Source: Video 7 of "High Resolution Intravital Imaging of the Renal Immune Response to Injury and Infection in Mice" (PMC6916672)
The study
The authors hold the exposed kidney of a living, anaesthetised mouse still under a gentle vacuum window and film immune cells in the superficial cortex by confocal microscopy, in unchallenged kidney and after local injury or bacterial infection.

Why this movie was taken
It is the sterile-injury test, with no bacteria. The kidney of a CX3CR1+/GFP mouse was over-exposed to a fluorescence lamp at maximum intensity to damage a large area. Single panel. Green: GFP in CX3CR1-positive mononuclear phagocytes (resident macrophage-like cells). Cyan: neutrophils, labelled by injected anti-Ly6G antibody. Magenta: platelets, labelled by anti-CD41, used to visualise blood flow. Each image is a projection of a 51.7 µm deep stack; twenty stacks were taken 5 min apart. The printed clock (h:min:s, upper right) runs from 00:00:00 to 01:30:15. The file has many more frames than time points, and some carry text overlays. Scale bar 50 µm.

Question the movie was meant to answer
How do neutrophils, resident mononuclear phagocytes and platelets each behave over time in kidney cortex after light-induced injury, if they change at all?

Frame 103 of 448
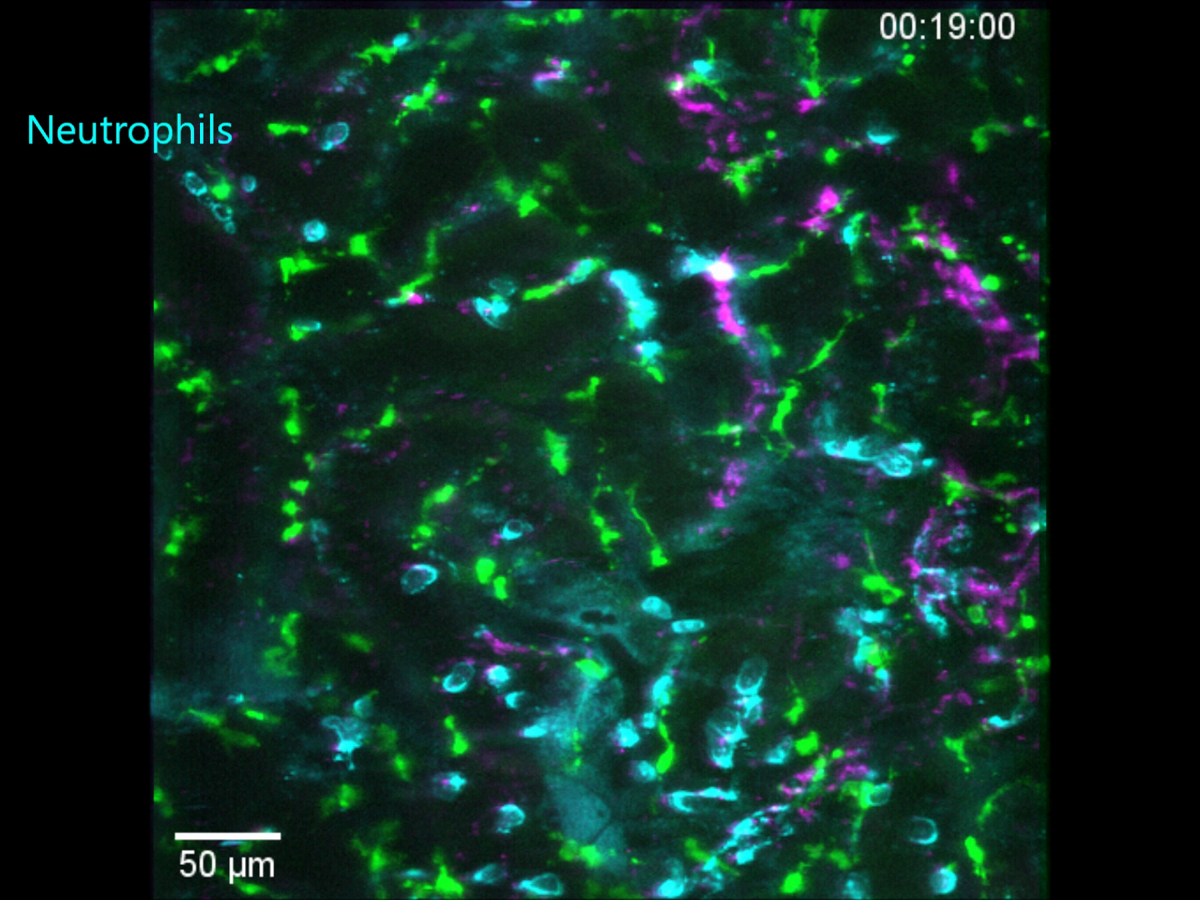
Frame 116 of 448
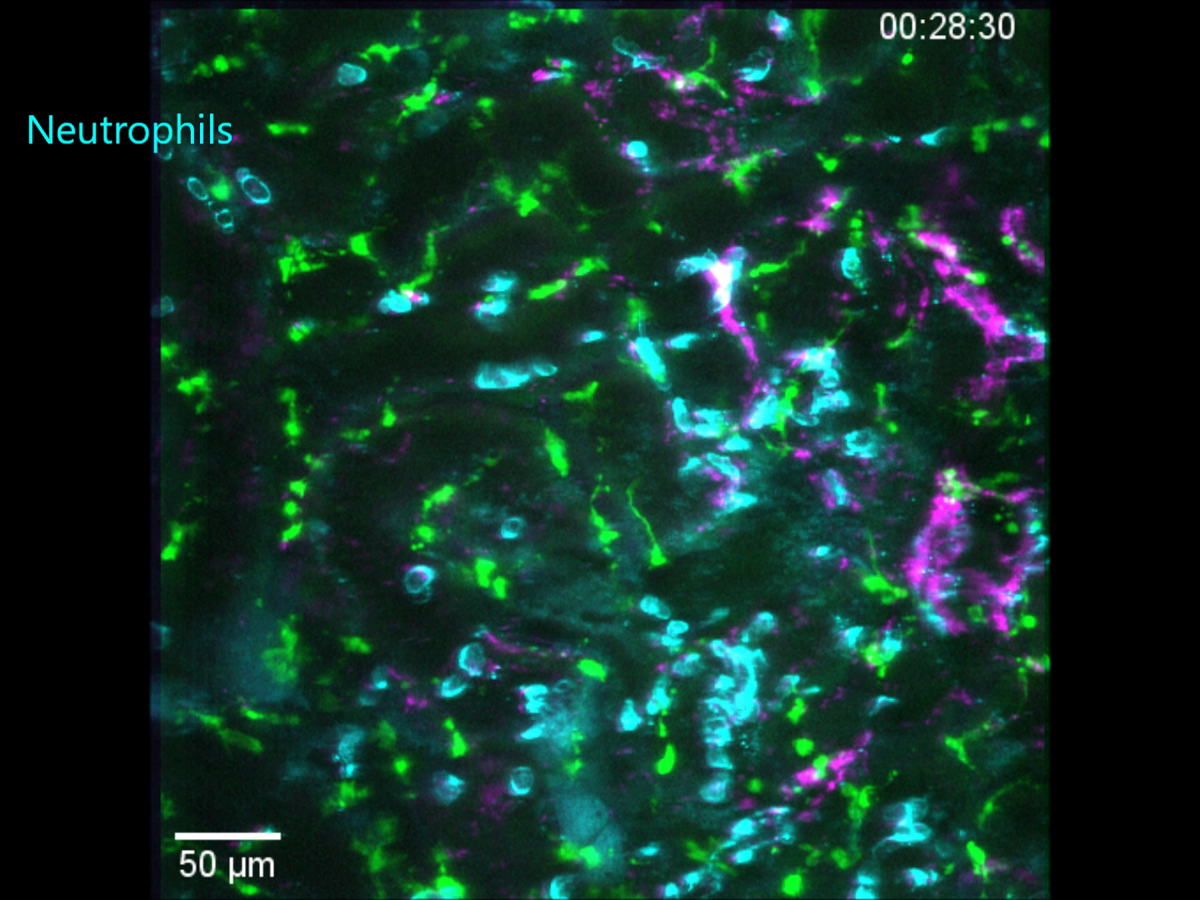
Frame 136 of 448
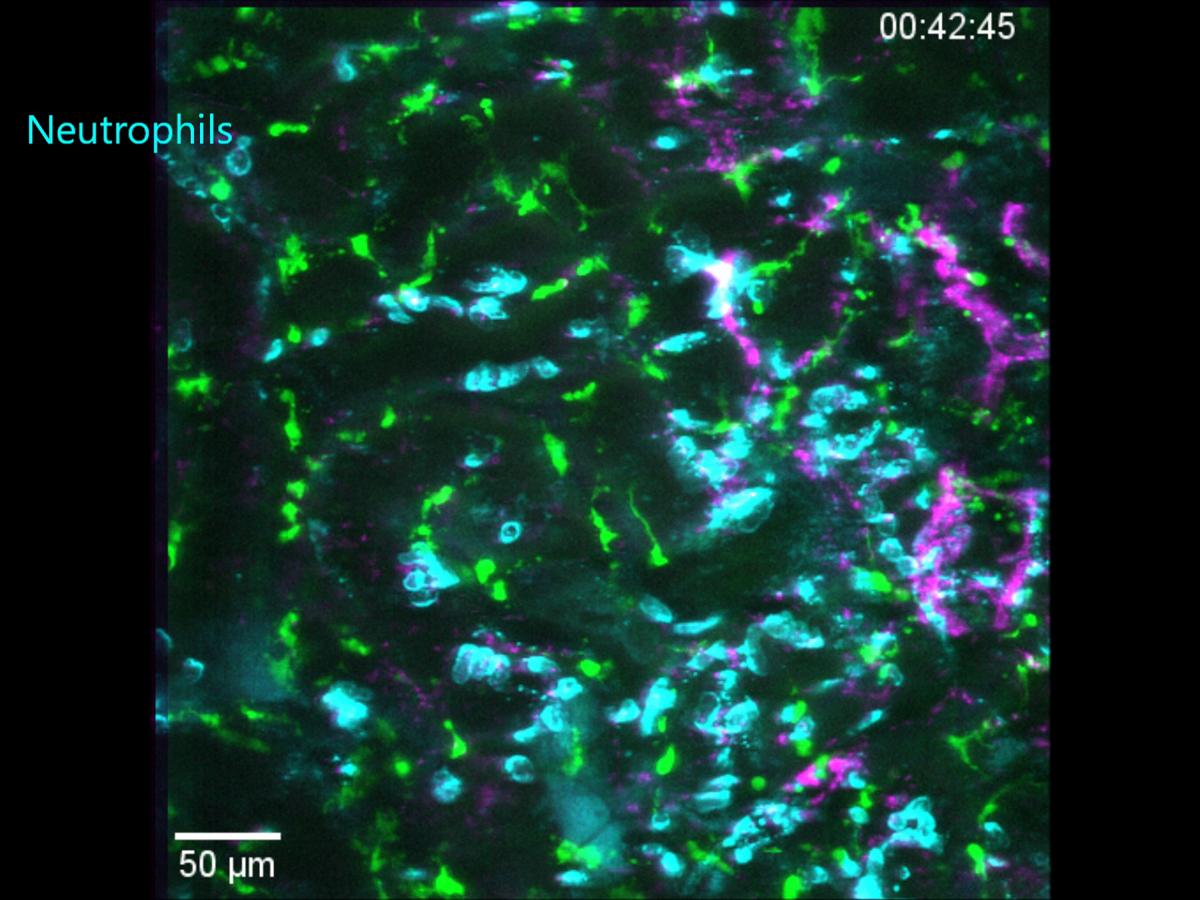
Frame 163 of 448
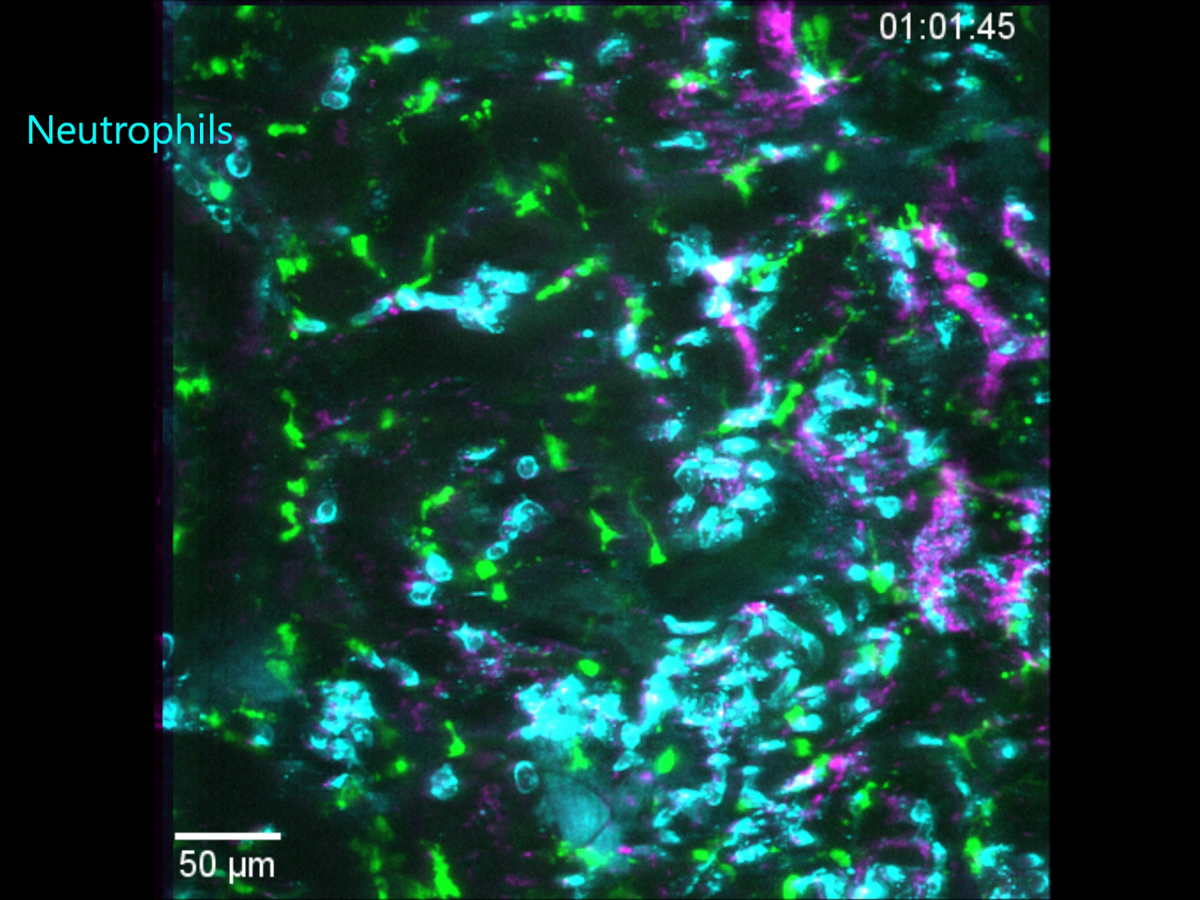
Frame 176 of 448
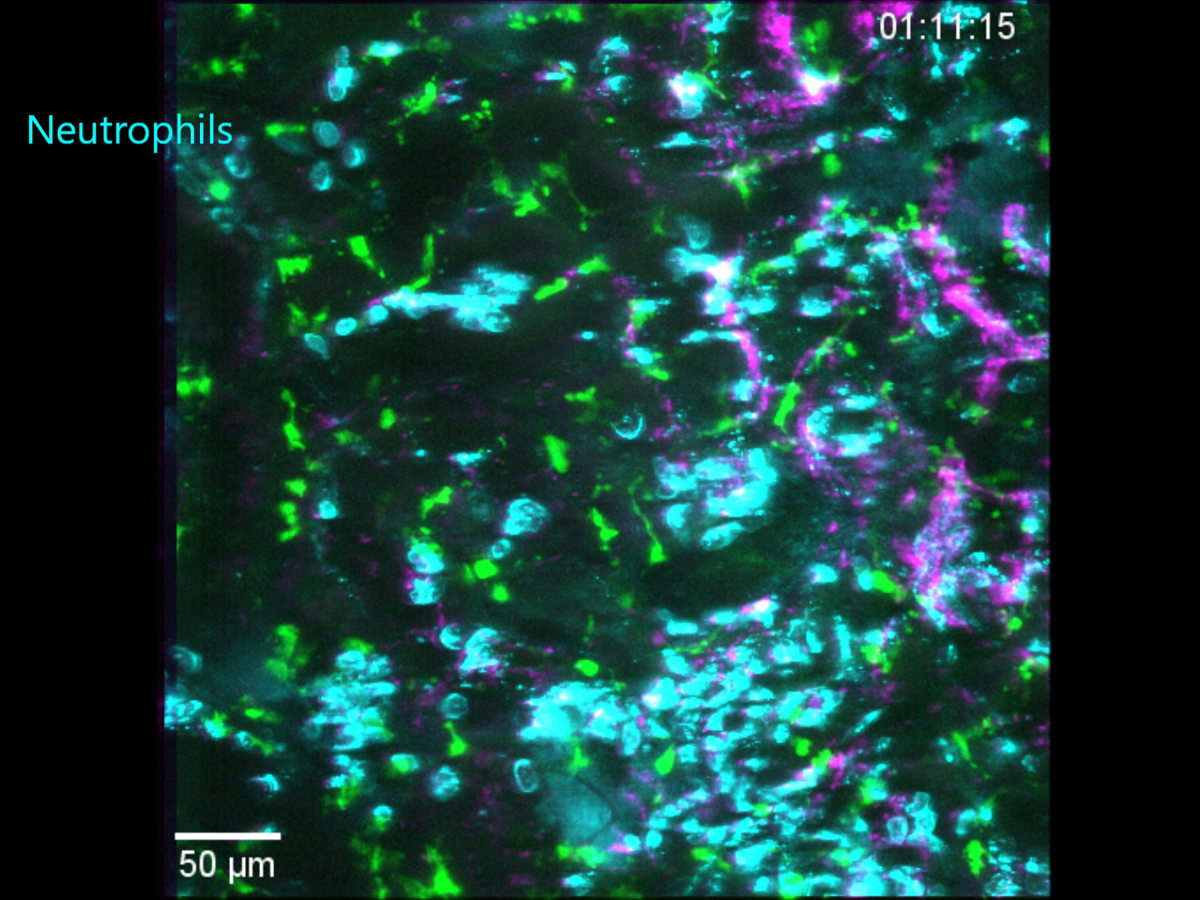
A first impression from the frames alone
Phagocytes nearest the damage break into beads before the large swarms form. Frames: branched GFP cells beside the damage become rows of beads within about 20 min, and GFP pieces rise from about 37 to 53 there but hardly at all on the far side. Dense swarms come later. The authors describe the network as stable. Knowledge: in other tissues resident macrophages can cloak small wounds and limit swarming. Inference: local loss of functional phagocytes may permit swarming, or they may be bystander light casualties.

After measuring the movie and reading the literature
Some phagocytes at a kidney light burn disappear
In one mouse kidney, six of eight fluorescent phagocyte objects at the image edge beside a light burn had lost their original outline by about an hour, against five of 61 elsewhere, and tiny fluorescent bodies appeared there within 15 minutes; whether the cells died is untested, and the largest neutrophil swarm grew where phagocytes stayed in place.

Three things the claim needs could not be tested: death of the phagocytes, their path in depth, and a second light-injured kidney. The proposed effect on swarming came out against.

The first reader saw branched phagocytes beside a light burn turn to beads before neutrophil swarms. The main movie's green also contains neutrophil cyan, so I measured Video 8, the same recording without it.

Something does happen at the right edge. Six of eight green objects present at the start had lost their outline by 57-76 min, against five of 61 elsewhere. Allowing for tissue shift and other thresholds kept the difference. Small green bodies rose there from 10 to 24 within 14 min, while neutrophils still covered about 2% of the strip.

The stronger wording fails. Only two or three of the eight are seen turning into beads, one or two of them by about 20 min; others fade, shift or stay branched. Pieces per original cell do not differ across the field (p=0.78). The body count depends on threshold, and peak counting is flat. An infected kidney filmed for 65 min lost just 2 of 37 cells, but its small-body count also swung from 28 to 41 to 34. Loss of outline is gradual and continues while neutrophils arrive, so loss of cells before neutrophils is not shown; only the first rise in small bodies is early.

Swarming does not follow phagocyte loss. Bead change and neutrophil gain are unrelated over 30 grid cells (rho 0.13, p=0.50), and neutrophils in the bottom-middle region nearly tripled by 19 min. There, none of five to eight phagocytes was lost. A weak trend in favour, lower overlap where neutrophils are denser (rho -0.23, p=0.06), does not change this.

Bystander damage by the burn is the simplest account, but platelets gather in the same strip at the same time, so light and vessel blockage cannot be separated. Movement out of depth is also open.

The paper says the network was not affected, and its overlay says stable. Figure 6 and Figure S2 do not count or mark breakup. Nearest opened papers describe lymph-node macrophage fragmentation during tissue preparation and laser ablation of microglia. What is left as new is small: a local exception, in eight edge objects of one animal, to a network described as stable.

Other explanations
1. Vessel blockage/ischaemia as cause; about 20%. For: platelet cover rises with the small bodies (0.55 to 5.9% by 19 min); cell overlap correlates with local platelets, rho -0.28, p=0.02. Against: position alone gives rho -0.30, so one field cannot separate them.

2. Movement, rounding, retraction or leaving the stack, or arriving small GFP+ cells; about 15%. For: several edge objects lose their outline without in-place pieces; one round GFP+ body moves. Against: median body 3.6 um is smaller than a leukocyte (established knowledge); 2-3 cells are seen turning into beads. The first reader's refuting test (3D tracking) cannot be run.

3. Imaging artefact (drift, focus, thresholding, edge of field); about 5%. For: threshold dependence, strips deform 2-5 px and the effect borders the image edge. Against: shift-tolerant test holds, sharpness flat, 75-87% of small bodies lie outside bright platelet signal.

Separate causal claim: phagocyte loss permits swarming; about 5%. For: at the right edge small bodies rise first; cell overlap tends to be lower where local neutrophils are denser, rho -0.23, p=0.06. Against: over 30 grid cells bead change and neutrophil gain are unrelated (late rho 0.13, p=0.50; early -0.05, p=0.79); 0 of 5-8 phagocytes lost in the biggest-swarm region in the shift-tolerant test. Depletion or single-cell ablation needed; not available.

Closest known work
Nearest on the phenomenon: PMC3365896 (opened in passages): lymph-node sinus macrophages fragment and release blebs. Same: resident macrophage fragmentation. Different: attributed to tissue preparation, not light.
PMC6513965 (opened in passages): a strong laser ablates single microglia in living brain. Same: intense light destroys a resident phagocyte. Different: deliberate, brain.
PMC9038224 (opened in passages): review; cites cloaking by resident macrophages (Uderhardt 2019, primary paper not opened) and fragments of dying neutrophils in swarms. Different: not kidney, not phagocyte breakup.
PMC10949579 (opened in passages): laser-injured retina, recruited macrophages form extracellular traps over days.
PMC8648768 (opened): commentary that only cites cloaking.
PMC6916672: the source, opened; reports an unaffected network.
Left as new: only the place and timing, a local loss of CX3CR1-GFP cell outlines at a kidney light burn in one recording described as stable.

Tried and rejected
Main-movie green: contaminated by cyan. Pieces per original cell: no difference, p=0.78 and 0.69. Peak count: flat. Higher thresholds 50-70: effect weak or absent. Last Video 8 frame (85.5 min): dropped, caption text inflates counts. Bead change against neutrophil gain: none, rho 0.13 and -0.05; against platelets 0.33 (p=0.08) and 0.35 (p=0.06). Drift as full cause: rejected by shift-tolerant overlap. My first wording, cells lost 'within 10-45 minutes, before most neutrophils', was withdrawn: the 6/8 count is from 57-76 min. Blended replay frames avoided.

